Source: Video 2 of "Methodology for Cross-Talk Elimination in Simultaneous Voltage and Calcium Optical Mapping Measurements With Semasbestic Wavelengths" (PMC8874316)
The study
The authors develop a way to record transmembrane voltage (Vm) and intracellular calcium (Ca) together with a single camera, by alternating the excitation light between two fluorescent dyes in isolated, perfused hearts of several species.

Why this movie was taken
It applies the method to isolated rabbit heart paced at different rates. JPW-6003 reports Vm and Rhod-2 reports Ca. The 13 columns are pacing cycle lengths, printed on top, from 350 ms (slowest, left) to 136 ms (fastest, right). The four rows are Vm odd beat, Ca odd beat, Vm even beat, Ca even beat. Each panel shows the heart surface. No colour key is given; presumably red is high signal and blue is low. Recordings with cycle lengths under 350 ms were interpolated in time so that every column lasts equally long; apparent speeds are therefore not real speeds. The printed counter runs to 350 with no unit. No scale bar.

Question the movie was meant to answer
How do Vm and Ca spread and recover across the heart surface at each pacing rate, and how do odd and even beats compare?

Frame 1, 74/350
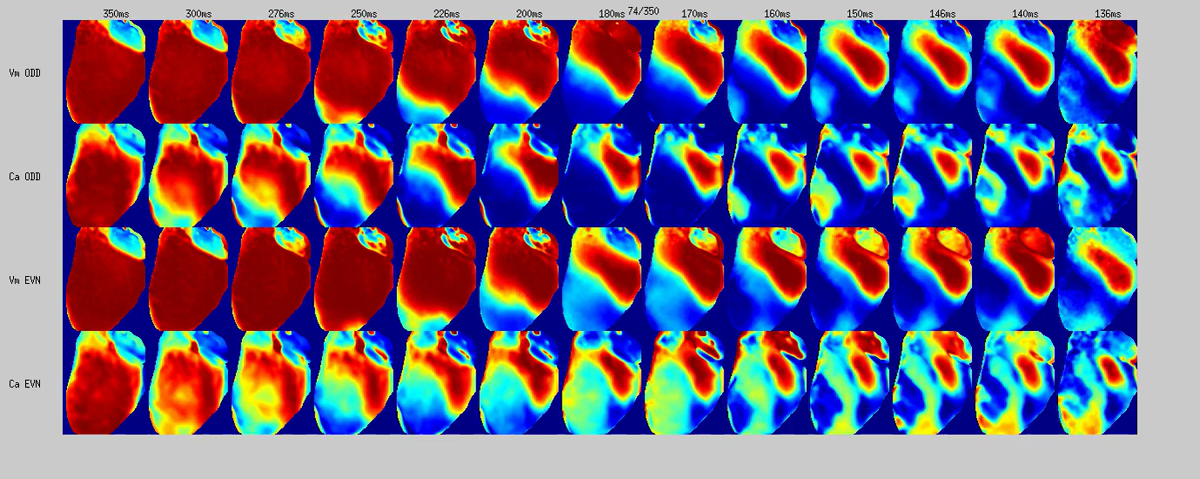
The system is the ventricular muscle of a perfused rabbit heart, a sheet of electrically coupled myocytes. In each cell, depolarization opens L-type Ca channels, and the entering Ca triggers a larger release from the sarcoplasmic reticulum through ryanodine receptors. SERCA and Na/Ca exchange then clear the Ca before the next beat. Faster pacing shortens the time for membrane channels and Ca release to recover, so successive beats can begin to alternate; the experiment probes this.

At 350 ms, JPW-6003 shows the ventricle almost uniformly depolarized and Rhod-2 shows Ca high throughout, while a separate structure at the base, probably an atrial appendage, stays lower. At 300 and 276 ms, Vm is still uniformly high but Ca is lower toward the apex, as expected if Ca release trails excitation. At shorter cycles, depolarization narrows to an oblique band containing a smaller Ca-rich zone. This probably is a wave still spreading, since the same clock reading represents less real time there, perhaps compounded by slower conduction; one frame cannot exclude recovery.

Odd and even beats already differ. Around 180–170 ms, Ca beyond the band is low on odd beats but intermediate on even ones, suggesting alternans with Ca left over from the preceding beat. At the fastest rates Ca is patchy.

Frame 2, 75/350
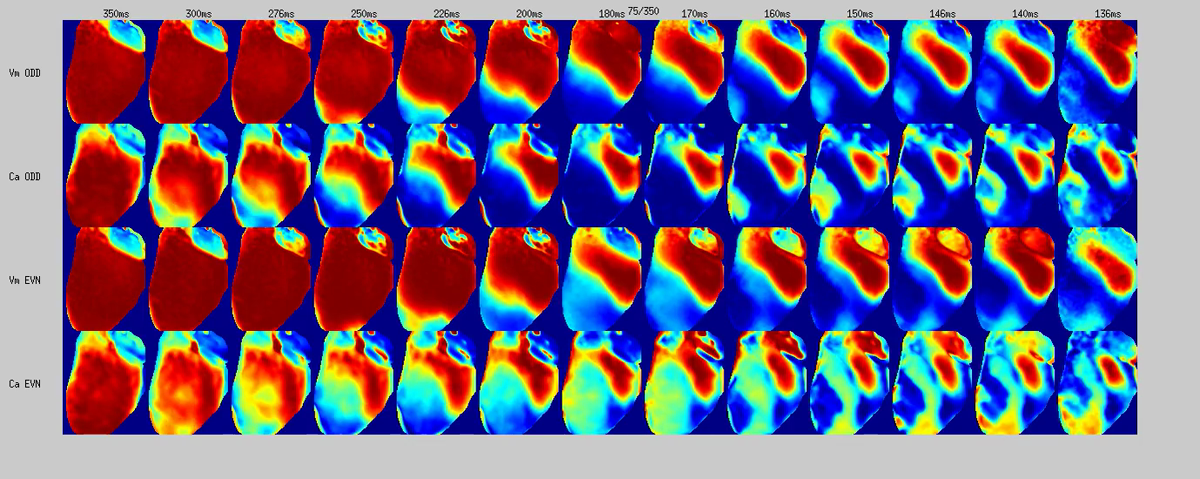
The ventricle has barely moved on in one clock step, but its excitation is still advancing. JPW-6003 rises along the depolarized border on both beats at 250 and 226 ms, by about 4–6% of full range, and less at 200 ms and on the 180–170 ms odd beats; at the fastest rates it hardly changes. Rhod-2 rises most at 300 and 276 ms, in lower muscle that is already fully depolarized, and also behind the 250–226 ms odd-beat fronts. All these changes point toward the apex, so they favour a spreading wave over recovery. Ca release still trails excitation: muscle already depolarized at 250 and 226 ms has not yet filled with Ca toward the apex.

Odd and even beats also differ at rates well short of the fastest. At 250 and 226 ms, depolarization reaches nearer the apex on the even beat than on the odd one. This step cannot show whether recovery, a slightly different activation path or a timing offset is responsible.

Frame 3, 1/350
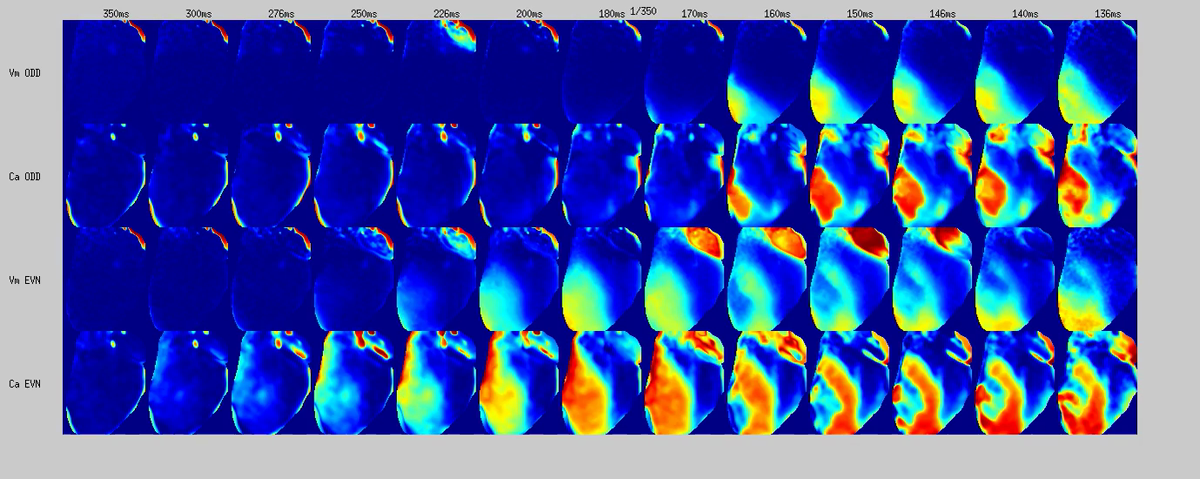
The counter has returned to 1, so this shows the muscle as a beat begins; the intervening recovery was not seen. At 350 and 300 ms the ventricle is nearly at rest in both signals, so each beat has time to repolarize and almost clear its Ca. As pacing quickens, even beats inherit residue from the preceding odd beat: mid-ventricular Rhod-2 starts at about 20% of its range at 276 ms, 60% at 200 ms and 75% at 170 ms, and lower-ventricular Vm stays raised from about 226 ms. Odd beats down to about 180 ms start near baseline. Long odd beats with large Ca release, followed by shorter, weaker even beats, probably explain this, as Ca clearance and repolarization run out of time.

At 160 ms and below, both beats begin with the apex still depolarized. Their residual Ca occupies partly different regions, suggesting spatially discordant alternans.

The presumed atrial appendage is already depolarized as the 170–146 ms even beats begin, so the atrium is not in step with the ventricle there.

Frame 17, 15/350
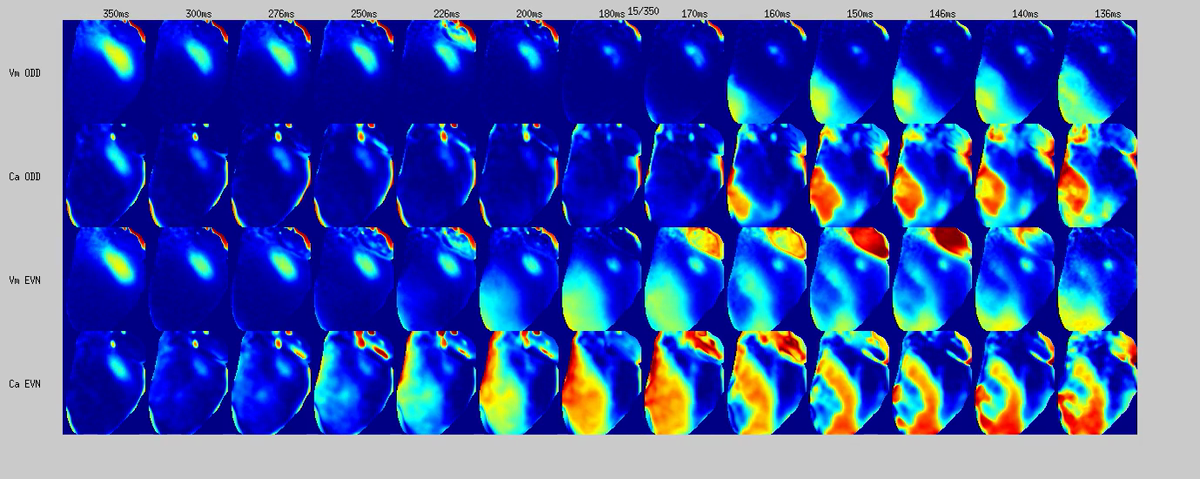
A new beat has started from one small site in the upper ventricle, presumably beneath the pacing electrode. There the stimulus opens Na channels, and current through gap junctions excites the neighbours. JPW-6003 shows this spot growing into an oblique ellipse on both beats, probably because conduction is faster along the muscle fibres than across them. This supports the spreading wave and places its origin at a focus, rather than along the whole base.

At 350 ms Rhod-2 follows several clock steps later with a smaller, similarly oriented patch, consistent with Ca release triggered by depolarization. Ca is fainter at 300 and 276 ms and cannot be resolved against residual Ca at the fastest rates.

The Vm patch is generally smaller at short cycles, largely as expected from the stretched time, but 300 ms lags 276 ms, so stimulus timing probably differs too. Residual apical Vm and Ca hardly change. On the 140 ms even beat the presumed atrial appendage begins depolarizing ahead of the ventricular wave's arrival, driven either by its own rhythm or by an impulse conducted up from the preceding beat.

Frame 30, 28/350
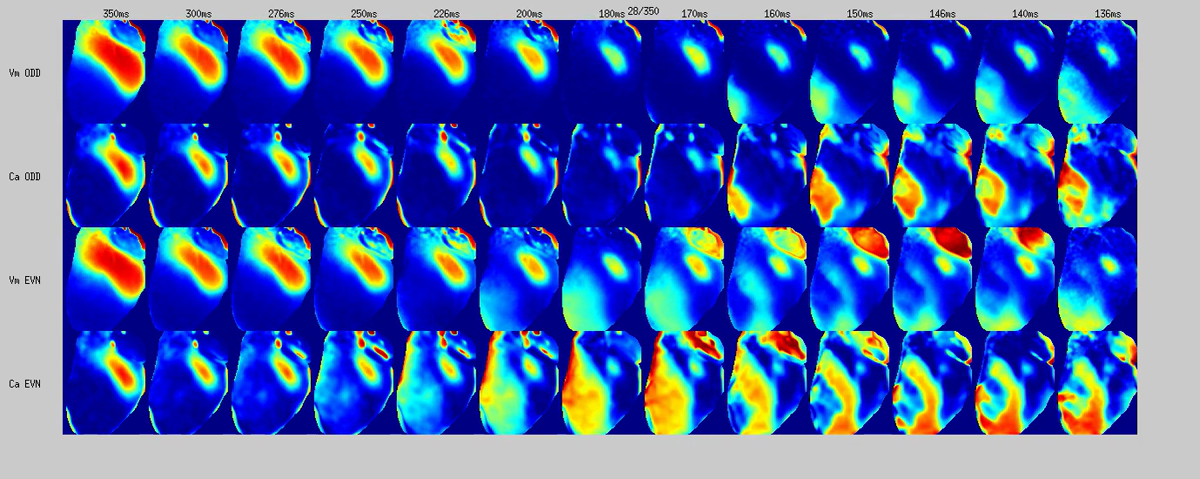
The ventricular wave is now spreading cell to cell through resting muscle, and Ca release follows inside it. JPW-6003 shows the ellipse lengthening obliquely faster than it widens, further supporting faster conduction along fibres; at 350 ms it crosses much of the upper ventricle. Its core brightens gradually over the interval although a single myocyte depolarizes in a few milliseconds, probably because each pixel pools many cells and depths, as measured with another dye in rabbit hearts (PMC4400155).

Rhod-2 rises in the same muscle, confined within the depolarized area and trailing by roughly six clock steps at 350 ms. Fresh Ca release is now clear down to 200 ms, including even beats above leftover Ca, but faint on the 180–170 ms odd beats.

At fast rates, residual apical Vm fades on 160–140 ms odd and 180–170 ms even beats while Ca falls less, suggesting that repolarization is outpacing Ca clearance there. At 140 ms (even), the presumed appendage depolarizes further, still ahead of the ventricular wave; at 170–160 ms it is repolarizing. It is therefore firing earlier in the real cycle there than the ventricular wave could explain, but whether by its own rhythm or by conduction from the preceding beat is open.

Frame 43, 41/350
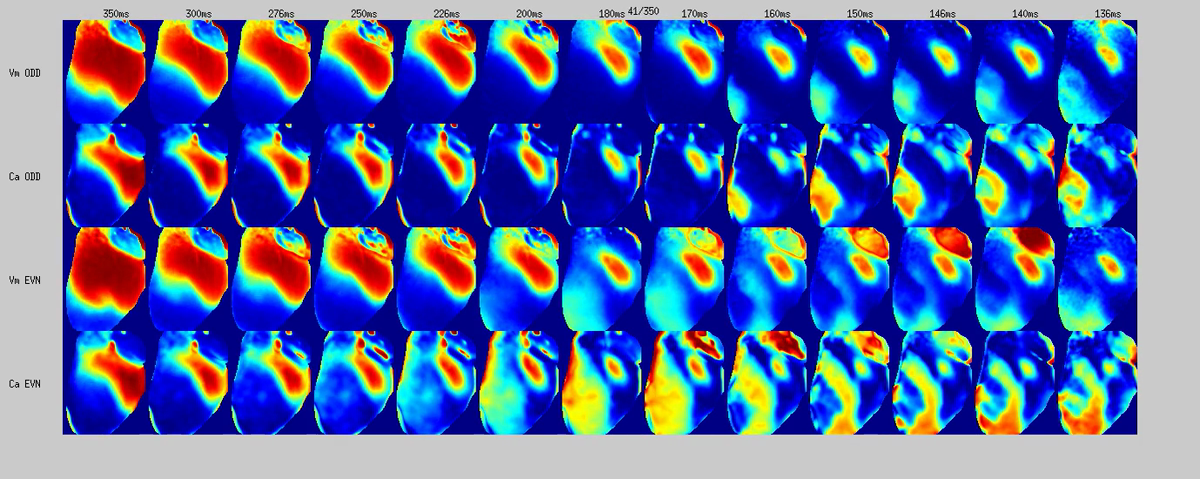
The wave now recruits muscle across its long axis, and Ca release keeps pace behind it. At 350 ms, JPW-6003 shows excitation reaching the ventricular margin and broadening toward the apex. Its front becomes two-lobed on the even beat, perhaps because fibre direction varies with depth or deeper activation is emerging. Toward the apex that beat leads the odd one by about 3 ms, although both began near rest and the odd beat reached the appendage-side margin 1–2 ms sooner. Because the lead reverses between regions, neither incomplete recovery nor a simple timing offset explains it; the two beats probably leave the stimulus site along slightly different paths.

Rhod-2 stays low ahead of the front and rises only in depolarized muscle, as expected if excitation triggers release. Fresh Ca is now clear on 180–170 ms odd beats and present at 160 ms, so release there was delayed, not absent. Leftover apical Ca is falling at most fast rates, well before the wave arrives.

The 140 ms (even) appendage is now strongly depolarized but still low in Ca; at 170–160 ms it is Ca-rich while its Vm is lower, consistent with Ca trailing voltage there too.

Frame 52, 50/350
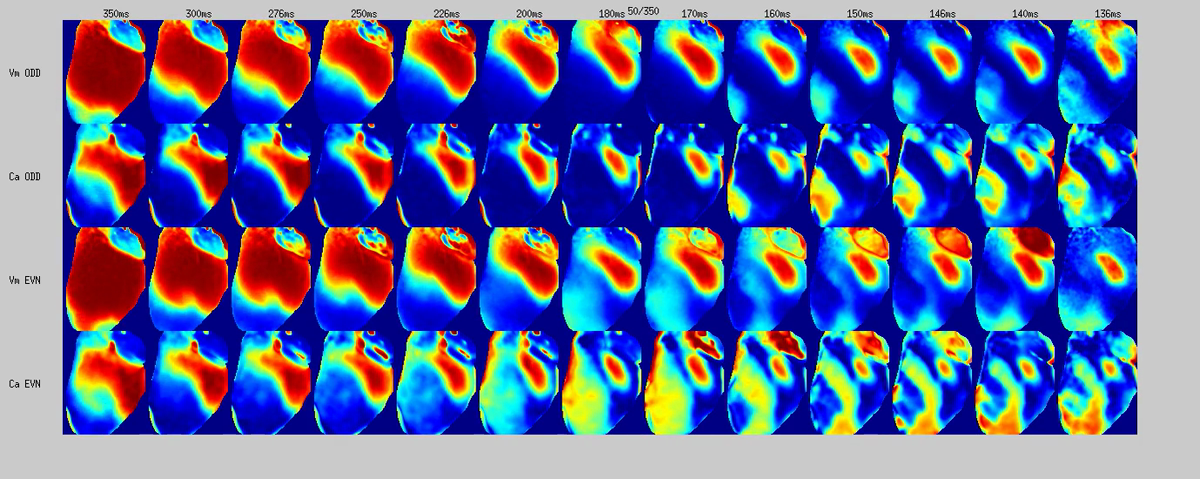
At 350 ms the ventricle is completing its activation. JPW-6003 shows the even-beat wave filling almost all visible muscle, while the odd beat still lags at the apex. Rhod-2 now rises diffusely across the lower ventricle ahead of the main Ca front, but within muscle already depolarized. Such broad release suggests that this region was excited almost together, probably by activation arriving from deeper layers or the conduction system as well as along the surface. The two-lobed front now appears at 300 and 276 ms even beats, and briefly on the 350 ms odd beat, so it is not peculiar to one beat and probably reflects tissue structure or activation route.

At 180–170 ms, odd-beat Ca has caught up and now looks at least as extensive as the even-beat patch, consistent with a large release from well-recovered muscle. At 180 and 136 ms, the presumed appendage on odd beats also depolarizes, in a wave from its ventricular-base side within about 10 ms, too soon after the stimulus to be a response to this beat unless it spread there directly; it is either its own beat or one started by the preceding ventricular beat.

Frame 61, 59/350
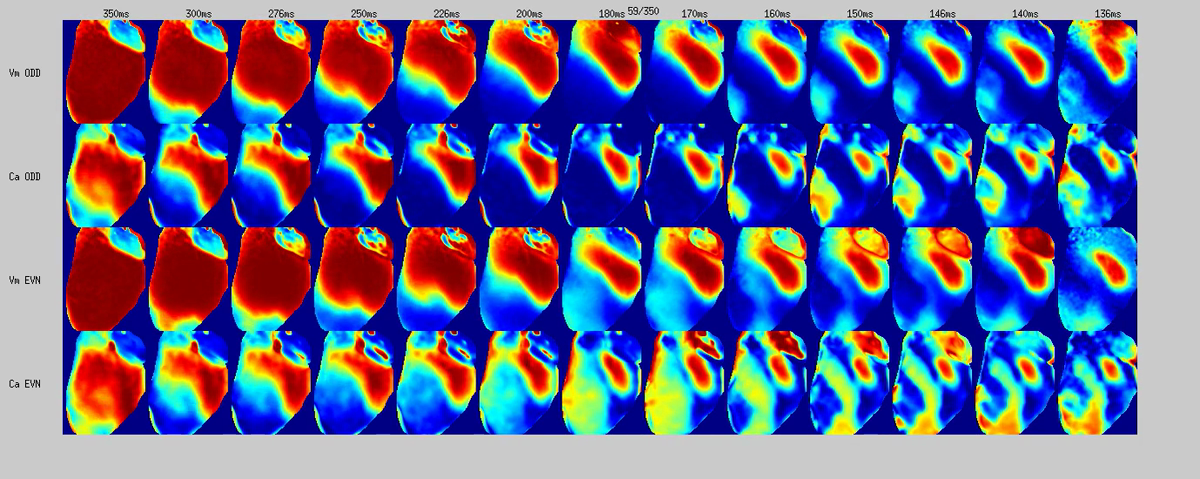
At 350 ms the whole visible ventricle has now depolarized and is holding its plateau, when L-type Ca current offsets outward K current, so Ca release is finishing its spread under a steady voltage. JPW-6003 shows the last apical muscle excited on the odd beat, with no repolarization near the pacing site. Rhod-2 brightens in place across the lower ventricle, without a sharp front passing through it; the apex, excited last, remains lowest.

The same sequence now appears at 300 and 276 ms. Even-beat excitation fills the gap between its two lobes and nears the apex, and Ca begins a faint, broad rise ahead of its main front. This repetition supports near-simultaneous activation of the lower ventricle, perhaps from deeper layers.

At 350 ms the odd beat trails by about three clock steps toward the apex in Ca as well as Vm, although both beats start together at the pacing site. Ca is therefore simply following the later excitation, which fits a small difference in activation path.

At 180 ms and below, the wave expands modestly, while leftover Ca ahead of it barely changes.

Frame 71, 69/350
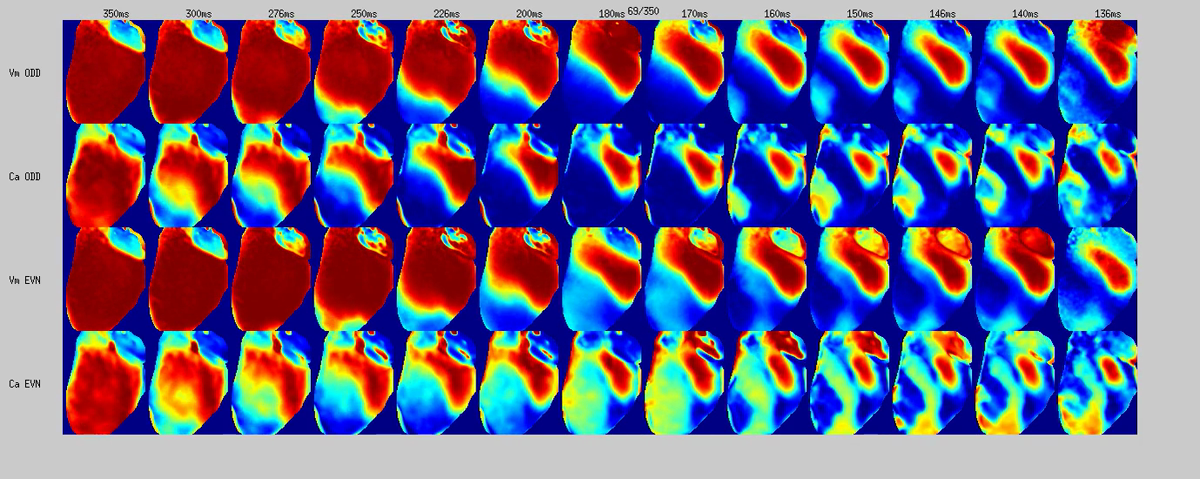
At 350 ms, excitation-contraction coupling now engages the whole visible ventricle: Rhod-2 rises through the last apical muscle on both beats, while JPW-6003 shows an unbroken plateau. The odd beat's Ca has nearly caught up, so its earlier deficit was mostly delay.

At 300 ms and then 276 ms, activation reaches the apex, with the odd beat again a few clock steps behind. Ca in the lower ventricle then brightens in place, with a local high spot ahead of the main Ca front at 300 ms, now on odd beats too. A Ca wave passing from cell to cell would not skip muscle like this; each region probably releases its own stores after local excitation, perhaps arriving from deeper layers. A faint similar rise begins on 250–226 ms even beats.

At the fastest rates the wave expands slowly and residual Ca changes little. In the 140 ms even-beat appendage, Ca begins to rise under sustained depolarization, supporting voltage leading Ca there.

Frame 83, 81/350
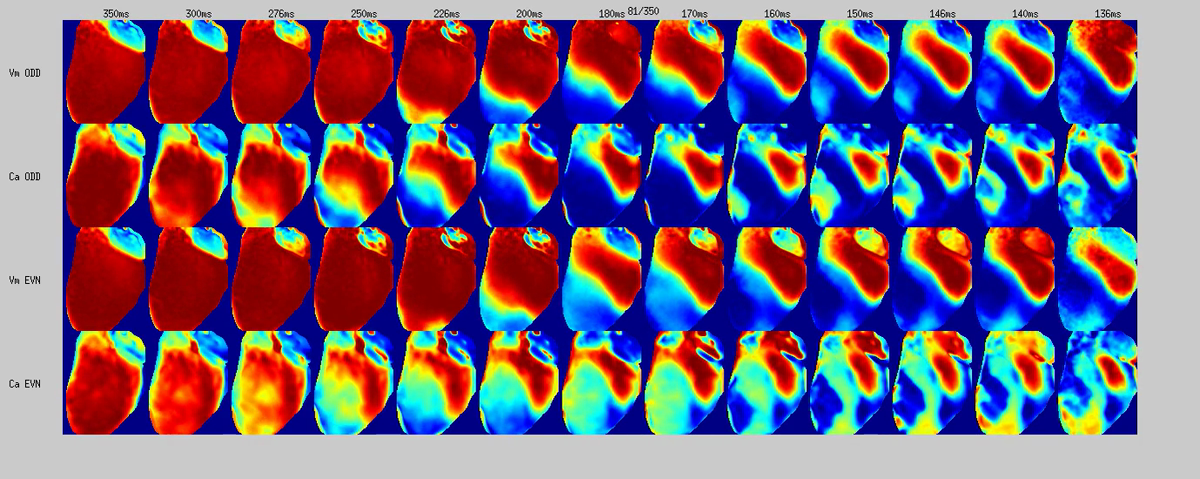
Activation is now finishing at the intermediate rates: JPW-6003 shows excitation covering the apex at 250 ms and on the 226 ms even beat, with the 226 ms odd beat just behind. Rhod-2 then climbs in place through the lower ventricle, with a local high spot ahead of the main Ca front at 250 ms. The same pattern has now appeared from 350 to 250 ms, which supports regional release after local excitation.

At 300 and 276 ms, odd-beat Ca has overtaken even-beat Ca in the mid and lower ventricle, although its excitation arrived later; only the last-excited apex still lags on the odd beat. Delay cannot explain that. Even beats may release less because ryanodine receptors or sarcoplasmic reticulum stores have not fully recovered. Each site appears to be displayed on one range shared by both beats, so this is a real amplitude difference, and a slight odd-beat excess at 350 ms may be its weakest form.

At 180 ms and below, the wave and its Ca widen modestly. In the 140 ms even-beat appendage, Vm starts to fall while Ca still rises, so its Ca transient outlasts peak depolarization.

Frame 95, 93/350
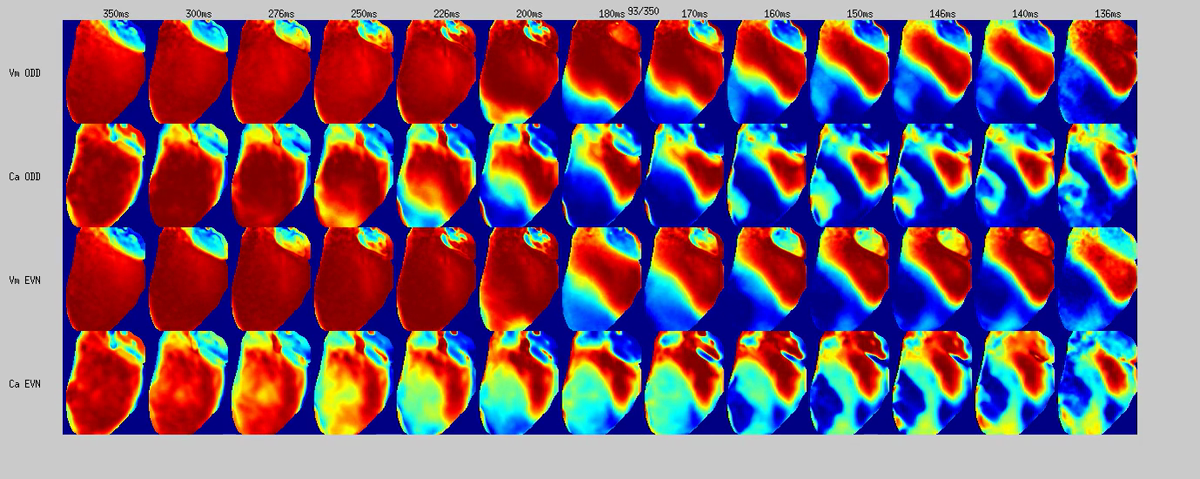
At 276–250 ms, the paired beats are now diverging in how much Ca they release, not just when. On odd beats Rhod-2 climbs through the lower ventricle, saturating most of it at 276 ms. On even beats the mid-ventricle stays intermediate, at about 70% of its range at 276 ms and 60% at 250 ms, although JPW-6003 shows that muscle fully depolarized. Muscle near the pacing site reaches high Ca on both beats, and at the apex the two beats are still nearly equal, so the deficit is regional, centred on the mid-ventricle. Since even beats also began with leftover Ca, their release is smaller still, as expected if stores or ryanodine receptors have not recovered.

At 180–170 ms, odd-beat excitation now extends further toward the apex than even-beat excitation, reversing the order at longer cycles. Incompletely recovered Na channels probably slow the even wave, which entered residually depolarized muscle.

At 350–276 ms, Vm dips slightly in the upper ventricle, possibly the earliest repolarization of muscle excited first. Ca at 350 ms has stopped rising and appears near its peak.

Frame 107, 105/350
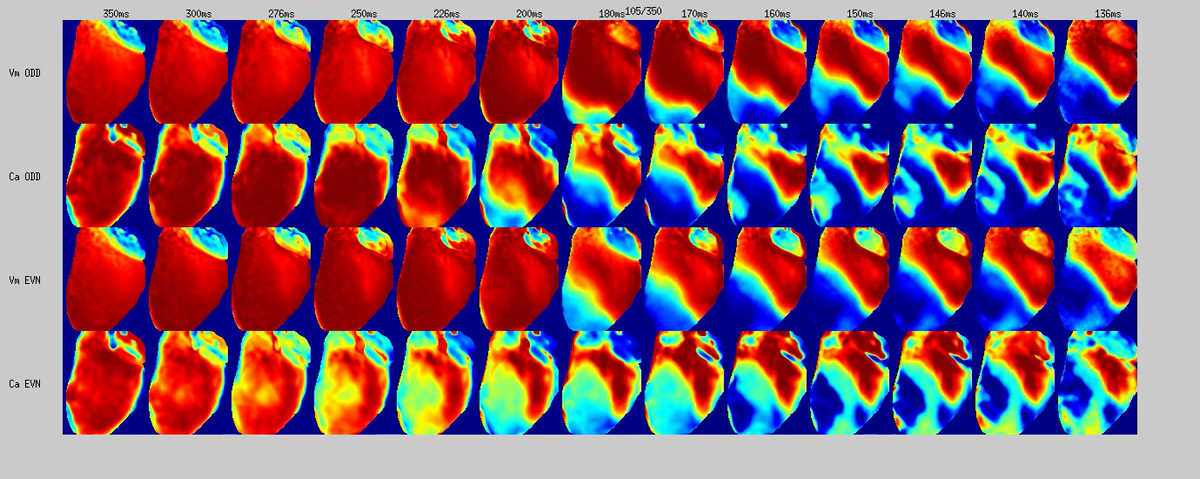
Activation is now complete at 200 ms: JPW-6003 shows both beats covering the apex almost together, so their fronts no longer differ much. Ca release still does. On odd beats, Rhod-2 saturates the lower ventricle at 250 ms, climbs through most of it at 226 ms, and at 200 ms forms the familiar high spot ahead of the main Ca front. Even beats at these rates rise only slightly in the mid-ventricle and stay intermediate there under full depolarization, although at 250 ms the apex still releases strongly. The regional Ca alternation seen at 276–250 ms therefore extends to faster pacing, and a failure to excite the muscle cannot explain it. Reduced store content or refractory ryanodine receptors remain likely.

At 180 ms, odd-beat excitation nearly reaches the apex and Ca there begins a faint rise, while the even wave lags well behind, so conduction timing now alternates too.

At 350–300 ms, Vm keeps slipping slightly in the upper ventricle, supporting early repolarization beginning where activation began. Ca remains high there. At 150 ms and below, the wave advances little.

